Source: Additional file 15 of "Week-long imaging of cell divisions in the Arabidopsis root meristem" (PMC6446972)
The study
The authors grow Arabidopsis thaliana seedlings on a confocal microscope stage, with the root between a coverslip and an agar block, and track the root tip automatically for up to a week to follow individual cells in and around the stem cell niche.

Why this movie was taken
Cells of the quiescent center (QC), a small group at the root tip, are known to cycle slowly, so single QC cells must be watched for days. This is an enlarged, sharpened view from a one-week film made without the fishing-line guides, so the root may turn or shift. No treatment; Col-0 background. Red: nuclei and chromatin (35S::H2B-mRFP1). Cyan: QC reporter (pWOX5::GFP(ER), green recoloured). Single panel; an arrowhead marks the tracked cell. Printed labels include epi (epidermis), cort (cortex) and endo (endodermis). Stacks were taken about every 13 min; there may be repeated still frames. No clock or scale bar is visible in the frames seen; whether this is a projection or one plane is not stated.

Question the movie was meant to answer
What does the tracked QC cell do over time, and how do its position and reporter signal compare with its neighbours?

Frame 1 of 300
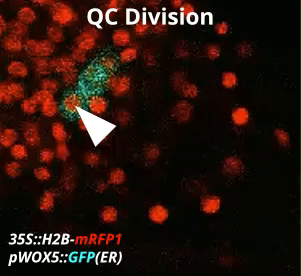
The quiescent center is resting at the heart of the root's stem cell niche, between the densely packed meristem on the shootward side and the sparser, larger cells of the root cap. WOX5 is a transcription factor gene switched on mainly here. In other studies it keeps the adjoining columella stem cells undifferentiated and restrains QC division, while the initials around the QC divide more often to supply cortex/endodermis, vascular tissue and root cap. The pWOX5 reporter reads promoter activity, and its GFP is held in the ER, so it outlines the cytoplasm around each nucleus; being fairly stable, it can also persist in daughters after transcription falls.

Here the reporter fills a short arc of about three or four cells lying across the root axis. The tracked cell sits at one end of that arc, so it is probably a peripheral QC cell beside the ground-tissue initials. GFP surrounds its nucleus, while the nucleus just rootward, probably a columella initial, has little GFP of its own. H2B shows a round nucleus with no condensed chromosomes, so the cell is in interphase, though H2B alone cannot distinguish G1 from G2. The film asks when it divides, in which orientation, and whether its daughters keep QC identity.

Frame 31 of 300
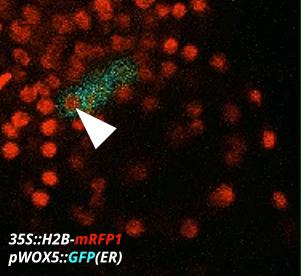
The tracked QC cell is still in interphase and still inside the WOX5 domain: its nucleus stays round, with no condensed chromosomes, and reporter GFP still surrounds it. The opening frames repeat one still image, so real biological time passes only near the end of this interval, and the lack of division so far says little about cycle length.

The QC row now looks straighter and lies at a different angle, while nuclei throughout the meristem and cap have changed places too. That points to the growing, unguided root turning or shifting through the optical section, rather than QC cells rearranging, since walls hold plant cells to their neighbours. The bright, GFP-poor nucleus that lay beside the tracked cell is no longer there, and a dimmer nucleus within the GFP domain now sits next to it, probably another QC cell brought into view.

Farther shootward, one meristem cell shows a compact, bright bar of H2B, probably a metaphase plate, which would mean cells outside the QC are cycling.

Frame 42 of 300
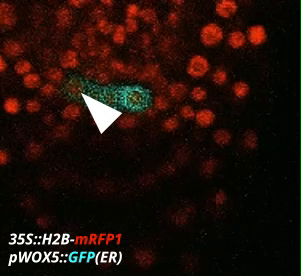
The tracked QC cell stays undivided while the whole root tip turns and probably also rolls around it. Its nucleus remains round and uncondensed at the end of the WOX5 row. That row turns steadily by roughly 45 degrees and keeps its cell order, with the cap turning along with it. This supports the earlier reading that the organ is reorienting while its walled cells keep their places. The turn continues in the same sense as before. In other studies, Arabidopsis roots on horizontal surfaces coil through a mix of gravitropism, touch response and circumnutation [PMC7288464], so differential growth farther up a coiling root is a likely driver, though slippage in the unguided mount could contribute.

The tracked cell fades in both H2B and GFP, while the QC cell at the opposite end becomes the brightest in the reporter and nuclei on that flank brighten. Paired loss in two independent markers suggests this end is leaving the focal plane, so it is not good evidence that WOX5 is shutting off.

In the meristem shootward of the QC, two compact H2B masses briefly lie one above the other, probably separating anaphase chromosomes, so proliferation there continues while the tracked cell stays in interphase.

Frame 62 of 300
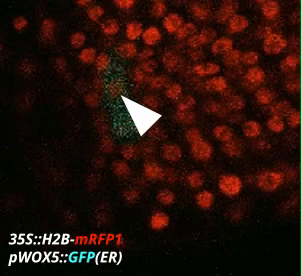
The root tip keeps turning in the same sense, and the tracked QC cell is carried round with it without dividing. The WOX5 row turns by about another 65 degrees, and the meristem and cap move with it, so the whole organ is reorienting while its cells keep their neighbours. The tracked nucleus stays round and uncondensed, still in interphase.

Reporter GFP in the brightest QC cells falls to about a third, most sharply midway through the turn, while the weaker GFP around the tracked nucleus changes little. Because ER-held GFP is fairly stable, so quick and selective a loss is more likely a change in depth or roll than WOX5 shutting off in those cells.

Weak GFP now reaches past the tracked nucleus, so another WOX5-expressing cell probably lies beyond it in this section. The QC is a small disc, so a tilted section can show a neighbour on both sides even of a peripheral cell.

Near the end of the interval, two meristem cells each form a compact H2B bar across the root axis, and in the next frame each bar has split into two masses separated along the file. These are metaphase plates passing into anaphase, so cells outside the QC are cycling and their files are lengthening.

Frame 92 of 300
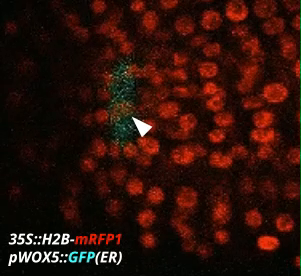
The tracked QC cell divides, ending its long interphase. Its chromatin first compacts into a small H2B mass within the WOX5 row, about 40% brighter and less than half the area of the interphase nucleus. One frame later it forms a narrow bar across the root axis, as a metaphase plate would. In the next two frames the H2B broadens and resolves into a rootward and a shootward patch, which the authors mark with two arrowheads. The chromatids have therefore separated along the root axis, and the new wall, which these markers do not show, should lie across it and stack the daughters. If each frame is one stack, plate to pair takes about 13–26 minutes. The daughters then overlap as one broad band, and only the shootward arrowhead remains.

GFP stays around the dividing chromatin and its daughters, so WOX5 reporter is not lost at mitosis, though inherited GFP cannot prove fresh transcription in either.

About 17 frames after the QC metaphase, the cell directly rootward, in the columella initial position, also divides: its round nucleus becomes a compact bar across the axis, then two nuclei one behind the other. That would lengthen a columella file; nothing here shows whether the two divisions are linked. In the outer meristem, H2B bars split into pairs along the files, so transverse divisions continue there too.

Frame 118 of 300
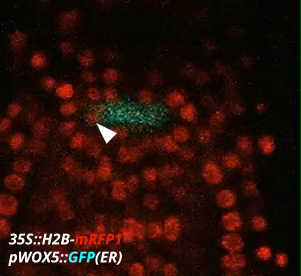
The tracked QC lineage shows no new division. Its nuclear signal stays diffuse, without condensed chromosomes, and the two daughters are not resolved as separate nuclei in this section.

The root tip meanwhile turns about 90–100 degrees in the same sense as before, abruptly at first, by roughly 50 degrees in about five frames, and then more slowly, carrying cap, WOX5 row and meristem together. Such a jump fits slippage, or a coiling root held by friction and then released, better than steady growth alone.

The marked nucleus now lies at one end of the row in weak GFP, while the central QC cells brighten. The GFP-rich cell that had flanked it is no longer evident, so whether it appears inside the row or at its end depends on which section of the QC disc is seen. Its weaker reporter could mean lower WOX5 promoter activity or simply a peripheral, out-of-focus position.

Early on, a meristem cell forms a compact H2B bar across the root axis, probably a metaphase plate, and a pair of bars in an outer file resembles anaphase, so transverse divisions continue to lengthen files.

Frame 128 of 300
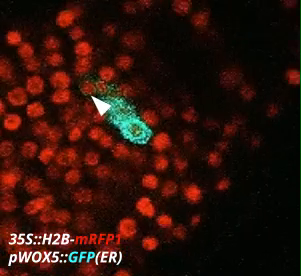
The tracked lineage stays in interphase, and its two daughters are probably resolved as separate nuclei. Two round nuclei sit close together in the weak-GFP end of the WOX5 row, the marked one shootward and its partner rootward and slightly inward. That is where the daughters of the division along the root axis should lie. They are probably the sisters, although the section could have moved onto an unrelated neighbour.

Reporter GFP becomes strikingly uneven. The QC cell at the opposite end brightens late into a sharp ring of ER around a dim nucleus, while the candidate sisters keep only faint GFP. The brightening is fast and accompanied by crisper H2B across the tissue, so it probably reflects a change in depth. Nearly all of the new contrast comes from that cell, whose GFP more than doubles, while GFP around the marked nucleus barely changes. The unevenness is therefore not evidence that WOX5 is falling in the daughters, although lower promoter activity there, or dilution of inherited GFP, remains possible.

The row, cap and meristem turn together by roughly 40–50 degrees, again in the same sense, so cell order within the organ is preserved.

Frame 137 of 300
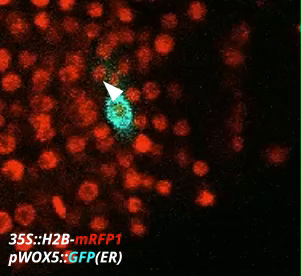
The tracked lineage stays in interphase, and the two candidate sister nuclei remain side by side, uncondensed, while the root turns gradually by another 20 degrees or so. Their constant spacing through that turn supports a real pair in adjoining cells, though it does not prove they are sisters.

Strong reporter GFP passes from the far-end QC cell to the cell next to the pair. Both show dim nuclei ringed by ER midway, then the far one fades to a faint haze. A handover this quick is better explained by the section moving through the QC disc than by WOX5 switching between cells. The candidate sisters stay weak in GFP with visible H2B throughout, and that low level holds steady while their neighbours change. It could mean a lower reporter content in this lineage or a section that misses most of its cytoplasm, and this interval does not separate the two.

In an outer file shootward of the QC, one cell ends the interval with a compact H2B bar across the root axis, probably a metaphase plate, so its division would lengthen that file.

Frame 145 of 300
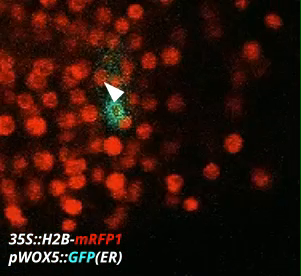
An outer-file meristem cell completes the mitosis suggested by its metaphase plate in the last note. Its single H2B bar becomes two parallel bars that separate along the file, and within about two more frames both round up into small, less condensed nuclei. Spindle forces have pulled the chromatids apart and nuclear envelopes have probably reformed. The two nuclei lie one behind the other in the file, so the new wall, which these markers do not show, should lie across the root axis and lengthen it. Soon afterwards another compact bar in the same region also splits into two bars along its file within one frame, a second transverse division in the outer tissue.

The tracked QC lineage, by contrast, stays in interphase, its candidate sister nuclei still adjacent and uncondensed.

The neighbouring QC cell keeps strong GFP through most of the interval, then dims abruptly as nuclei across the meristem are replaced by a different arrangement. A shift in imaged depth explains this better than WOX5 shutdown, especially as faint GFP persists around and beyond the candidate pair.

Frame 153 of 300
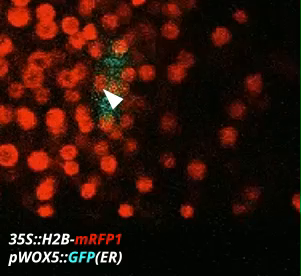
The tracked QC lineage remains in interphase: the two candidate sister nuclei stay adjacent and uncondensed. Shootward of them, several provascular or ground-tissue nuclei show rounded H2B with a dark centre, probably the nucleolus, which also fits interphase.

The adjoining QC cell's GFP rebounds briefly, arguing against the WOX5 shutdown I considered, then weakens gradually as an H2B-richer nucleus replaces its dim, ER-ringed one. At the end, GFP strengthens on the opposite side of the pair, around another nucleus. WOX5-expressing cells therefore flank the pair on both sides again, so its recent "end of the row" position probably reflected the section rather than QC architecture.

Nuclei in the outer files are replaced in jumps while those near the axis largely persist until the last step, suggesting the root is rolling about its long axis, perhaps with a depth shift. Elongated and paired nuclei appear there, but with no clear metaphase or anaphase sequence, I would not count new divisions.

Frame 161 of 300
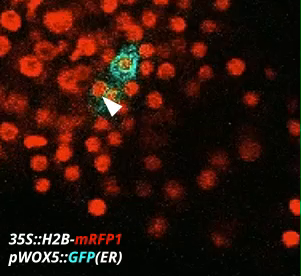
The tracked QC lineage stays in interphase: the marked nucleus and its candidate sister remain adjacent and uncondensed as the row tilts by roughly another 20 degrees. Their unchanged pairing supports adjoining cells, with the partner still rootward.

The QC cell on one side of the pair gains GFP steadily, until a crisp ER ring surrounds its nucleus, while GFP on the other side fades but persists. Nuclei in the outer files are again replaced over the same period, so the section probably moved into that cell, though rising WOX5 promoter activity could contribute. By the end the partner overlaps more reporter than the marked nucleus. The daughters may therefore differ in GFP content, but overlying signal could mimic this.

In an outer file, a round nucleus gives way at the end to a compact bar lying closer to the root axis than across it. This could be a metaphase plate for a longitudinal division, which would add a file rather than lengthen one, but without anaphase, overlapping nuclei remain possible.

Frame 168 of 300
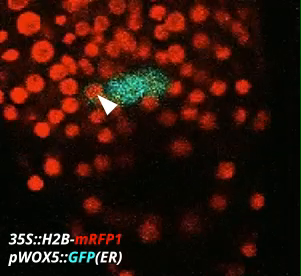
The tracked QC lineage remains in interphase: the marked nucleus stays round and uncondensed, ringed by faint reporter GFP, while the row swings by another 45 degrees or so with cap and meristem. Its candidate sister becomes progressively harder to resolve, so this interval adds nothing on sisterhood or unequal GFP inheritance.

The neighbouring QC cell starts with a crisp ER ring around its nucleus, then a second cell beyond it fills with GFP, and finally both form a grainy, continuous patch without clear nuclei. That sequence fits the section moving through peripheral cytoplasm of two QC cells better than new WOX5 induction. GFP on the pair's opposite side fades, leaving the marked cell again at the row's apparent end. Its persistently low GFP beside two strong cells still allows weaker promoter activity there.

The compact bar I suggested might be a longitudinal metaphase gives way to rounded nuclei without a visible anaphase, so that division remains unconfirmed.

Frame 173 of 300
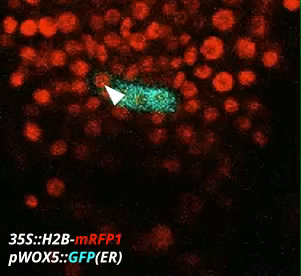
The tracked QC cell is still in interphase, its nucleus round and uncondensed within weak reporter GFP, while the root tip turns gradually by about another 25–30 degrees. The cell keeps its place at the shootward-tilted end of the WOX5 row, so cell order again survives the turn. Its candidate sister cannot be picked out securely.

The two GFP-rich QC cells resolve from a grainy patch into adjoining cells with small, dim nuclei set in ER signal. This supports the earlier reading that the section had been grazing their cytoplasm. Their GFP and H2B across much of the tissue dim together midway and then recover, which points to a brief loss of focus or depth, not WOX5 regulation. The tracked cell's GFP, however, stays low after that recovery, consistent with weaker promoter activity or residual inherited GFP.

Large nuclei fade from one flank of the meristem and appear on the other, probably because the root is tilting or rolling. No mitosis is clear.

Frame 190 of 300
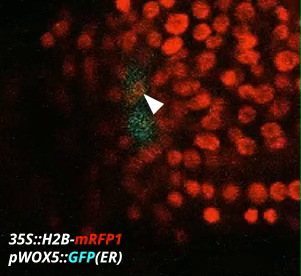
The tracked QC cell remains in interphase while the root tip turns smoothly through another 75 degrees or so. Its nucleus stays round and uncondensed, with the cap, WOX5 row and meristem swinging together. A faint H2B patch lies just rootward of it, where the candidate sister was last placed, but it is too blurred to confirm the pair.

The two GFP-rich QC cells first show distinct ER rings around their nuclei. The far one then fades from view, and finally the near one dims too, while weak GFP becomes visible beyond the tracked nucleus. WOX5-expressing cytoplasm thus flanks it on both sides, so its "end of the row" position again depended on the section. The stepwise loss, as meristem nuclei are replaced, fits rolling or a depth shift better than WOX5 shutdown. With the GFP contrast so reduced, the case for lower promoter activity in the tracked cell weakens.

In the meristem, outer nuclei line up in orderly files, and elongated H2B shapes nearer the axis could be overlapping nuclei; no mitosis is clear.

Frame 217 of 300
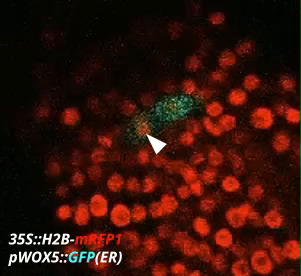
The tracked QC lineage stays in interphase, embedded in the WOX5 row. For most of the interval, reporter-positive cells flank it on both sides, as they did one full turn earlier when the root pointed the same way. The GFP around the lineage is also about as strong as it was then, roughly a day earlier if each frame is one stack, so no lasting loss of reporter is evident. Its H2B lengthens from a round patch into a short, uncondensed band along the root axis, at times with a dimmer rootward lobe, then looks rounder again after the root turns. Two overlapping daughter nuclei stacked along that axis would give this shape, as expected from the division seen earlier. It could also be one nucleus with a neighbour behind it, because no clear gap is resolved.

GFP is low where the band lies, yet ER is excluded from nuclei, so a section filled by nuclei would look GFP-poor even with WOX5 active. Late on, the root tip swings by roughly 70 degrees in the same sense as before. GFP strengthens on one side of the lineage and fades on the other as meristem nuclei are replaced, pointing to a new section rather than opposite WOX5 responses. No mitosis is clear.

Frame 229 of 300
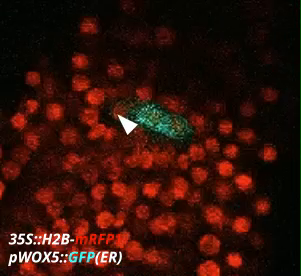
The tracked QC lineage stays in interphase: its H2B remains diffuse and uncondensed as the root tip turns by roughly 50–60 degrees, gradually at first and faster toward the end, with cap, WOX5 row and meristem moving together.

On one side of the tracked nucleus, the WOX5-rich zone changes from one clear ER-ringed nucleus to two dim nuclei end to end, each surrounded by GFP. This could suggest a neighbouring QC cell has divided, but no condensed chromosomes appear, the GFP patch lengthens, and meristem nuclei are replaced at the same step. A second, already existing QC cell probably entered the section.

Meanwhile the weak GFP beyond the tracked nucleus fades and its H2B dims, so this flank is probably leaving focus, and its low GFP is poor evidence of reduced WOX5 promoter activity. The candidate sister is not resolved.

A compact H2B bar appears briefly in an outer file, possibly a metaphase plate, but no anaphase follows.

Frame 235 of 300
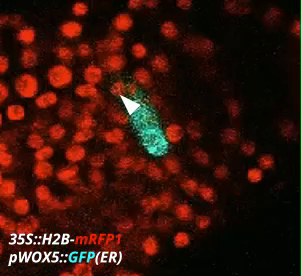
The tracked QC lineage stays in interphase, and its candidate daughter pair is visible again. As the marked nucleus sharpens, a second small, round, uncondensed nucleus appears beside it on the rootward side, both in weak GFP, and by the end a narrow gap separates them. This is the arrangement seen when the pair was last clear, and it fits the earlier mitosis, whose chromatids separated along the root axis. That these two nuclei are its products remains an inference, because the daughters were not resolved continuously in between.

Cap, WOX5 row and meristem turn together by roughly 35 degrees or more. The two neighbouring QC cells lose their dim, ER-ringed nuclei and the far one becomes a bright, grainy patch, as expected if the section now grazes its cytoplasm rather than WOX5 rising. With both nuclei of the pair now resolved, their low GFP again allows weaker promoter activity or diluted inherited reporter.

On the near flank, large nuclei with dark, probably nucleolar centres come into section, consistent with interphase; no mitosis is clear.

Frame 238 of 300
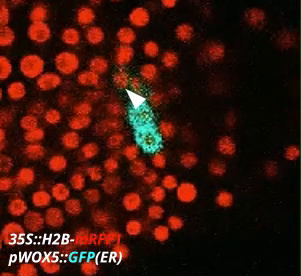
The tracked QC lineage remains in interphase, and its candidate daughters stay together as the root tip turns only about 10–15 degrees. Their two round, uncondensed nuclei turn with the WOX5 row, the partner still rootward of the marked one. This supports adjoining walled cells but adds no direct proof of sisterhood.

The far QC cell changes from a grainy GFP patch to a clear ER ring around a dim nucleus, and the cell between it and the pair then shows a similar dim center. That order supports my earlier reading that the section had been grazing their cytoplasm. With nuclei of all four cells now in section, the pair's much weaker GFP is a fairer comparison. However, these neighbours were equally bright one turn earlier at this heading and several-fold dimmer in between, whereas GFP around the pair changed far less. A repeating, orientation-linked contrast is not a progressive loss of WOX5 activity in the daughters, though a steady difference between cells remains possible.

Large meristem nuclei on the pair's flank persist while crisp nuclei replace blurred ones on the opposite flank, so the root is probably tilting or rolling. The elongated shootward nuclei keep their shape without condensing, so I count no mitosis.

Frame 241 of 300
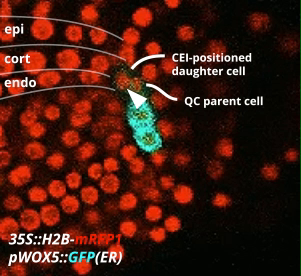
The tracked QC division has probably supplied a replacement for a ground-tissue stem cell. The authors label the shootward nucleus a "CEI-positioned daughter cell" (cortex/endodermis initial) and its rootward partner the "QC parent cell". That identifies the pair as the products of the mitosis seen earlier, whose chromatids separated along the root axis. The shootward daughter sits at the tip of the endodermal file, beside the end of the cortical file, while its partner stays in the QC row.

In other studies, position-dependent signals set root cell fate, and a CEI divides to renew itself and found new cortex and endodermis cells. Clonal work found that extra QC divisions after RBR silencing yielded only columella stem cells [PMC3841101], so a daughter at the ground-tissue position is notable. "CEI-positioned" describes location, and neither CEI identity nor a ground-tissue division is shown here. Both nuclei are uncondensed, in similarly weak GFP, so the reporter does not separate their fates, and low GFP alone cannot mean that QC identity is lost.

After one small step, in which nuclei on the opposite flank come into focus, the same image is held, so no further biological time passes.

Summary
The WOX5-expressing QC forms a short row between meristem and root cap. In other studies it keeps surrounding initials undifferentiated, divides rarely and can replace them. The tracked QC cell stayed in interphase through frame 67, then divided: its chromatin compacted at frame 68, formed a plate across the root axis at frame 69 and split into rootward and shootward patches at frames 70–71. The daughters' nuclei were seen side by side at about frames 119–161, were often unresolved later, and were clear again at frames 233–241. The shootward daughter ended at the tip of the endodermal file, and its partner remained in the QC row. A neighbour in the columella initial position divided at frames 86–90, and outer meristem cells passed from metaphase to anaphase at frames 60–61, 137–140 and 142–143. The root tip turned in one sense through nearly two full turns, QC, cap and meristem together, as a coiling root would. Frames 1–25 and 239 onward are held. With one stack per moving frame, the rest covers about 47 h. A clocked full-view film from the study shows a closely matching run of turns at about hours 52–99, probably the same root, but no clock is visible here.

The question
The tracked QC cell divided once, transversely, placing one daughter at the cortex/endodermis initial position and keeping one in the QC. The movie answers this largely: mitosis and its orientation rest on frames 68–71, and final position on the adjacent nuclei and the authors' labels at 240–241. For reporter signal, the lineage is weaker than its two brightest QC neighbours, but those neighbours' GFP varies about five-fold with the direction the root points, brightest at frames 126–140 and 235–241 and weakest at 62–97 and 190–206. At the same heading one turn apart, GFP around the lineage is nearly unchanged, so no lasting loss after division is shown. Cycle length, daughter fate and any change in WOX5 transcription are not established.

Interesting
First, GFP around the tracked lineage varies only about two-fold while its neighbours swing about five-fold and return to similar levels each turn. Depth or roll explains those swings better than WOX5 regulation, although a steady difference between QC cells could still exist. Moderate confidence. A nuclear WOX5 reporter, quantified in 3D against a constant marker, would test this.

Second, the GFP-rich QC cells repeatedly have dimmer H2B than surrounding nuclei (frames 217 and 241). This could reflect weak 35S activity or different histone turnover in slow-cycling cells, but depth or display overlay could mimic it. Low confidence. A DNA stain, an H2B line with its native promoter and FRAP would test it.

Third, I saw no formative division of the CEI-positioned daughter in about 170 frames after the QC mitosis, roughly 37 h at one stack per frame. It may keep a slow QC-like cycle before acquiring initial behaviour, though a mitosis could be missed or observation may be too short. Low confidence. Longer tracking with CYCD6;1, SCR and cell-cycle reporters would test this.

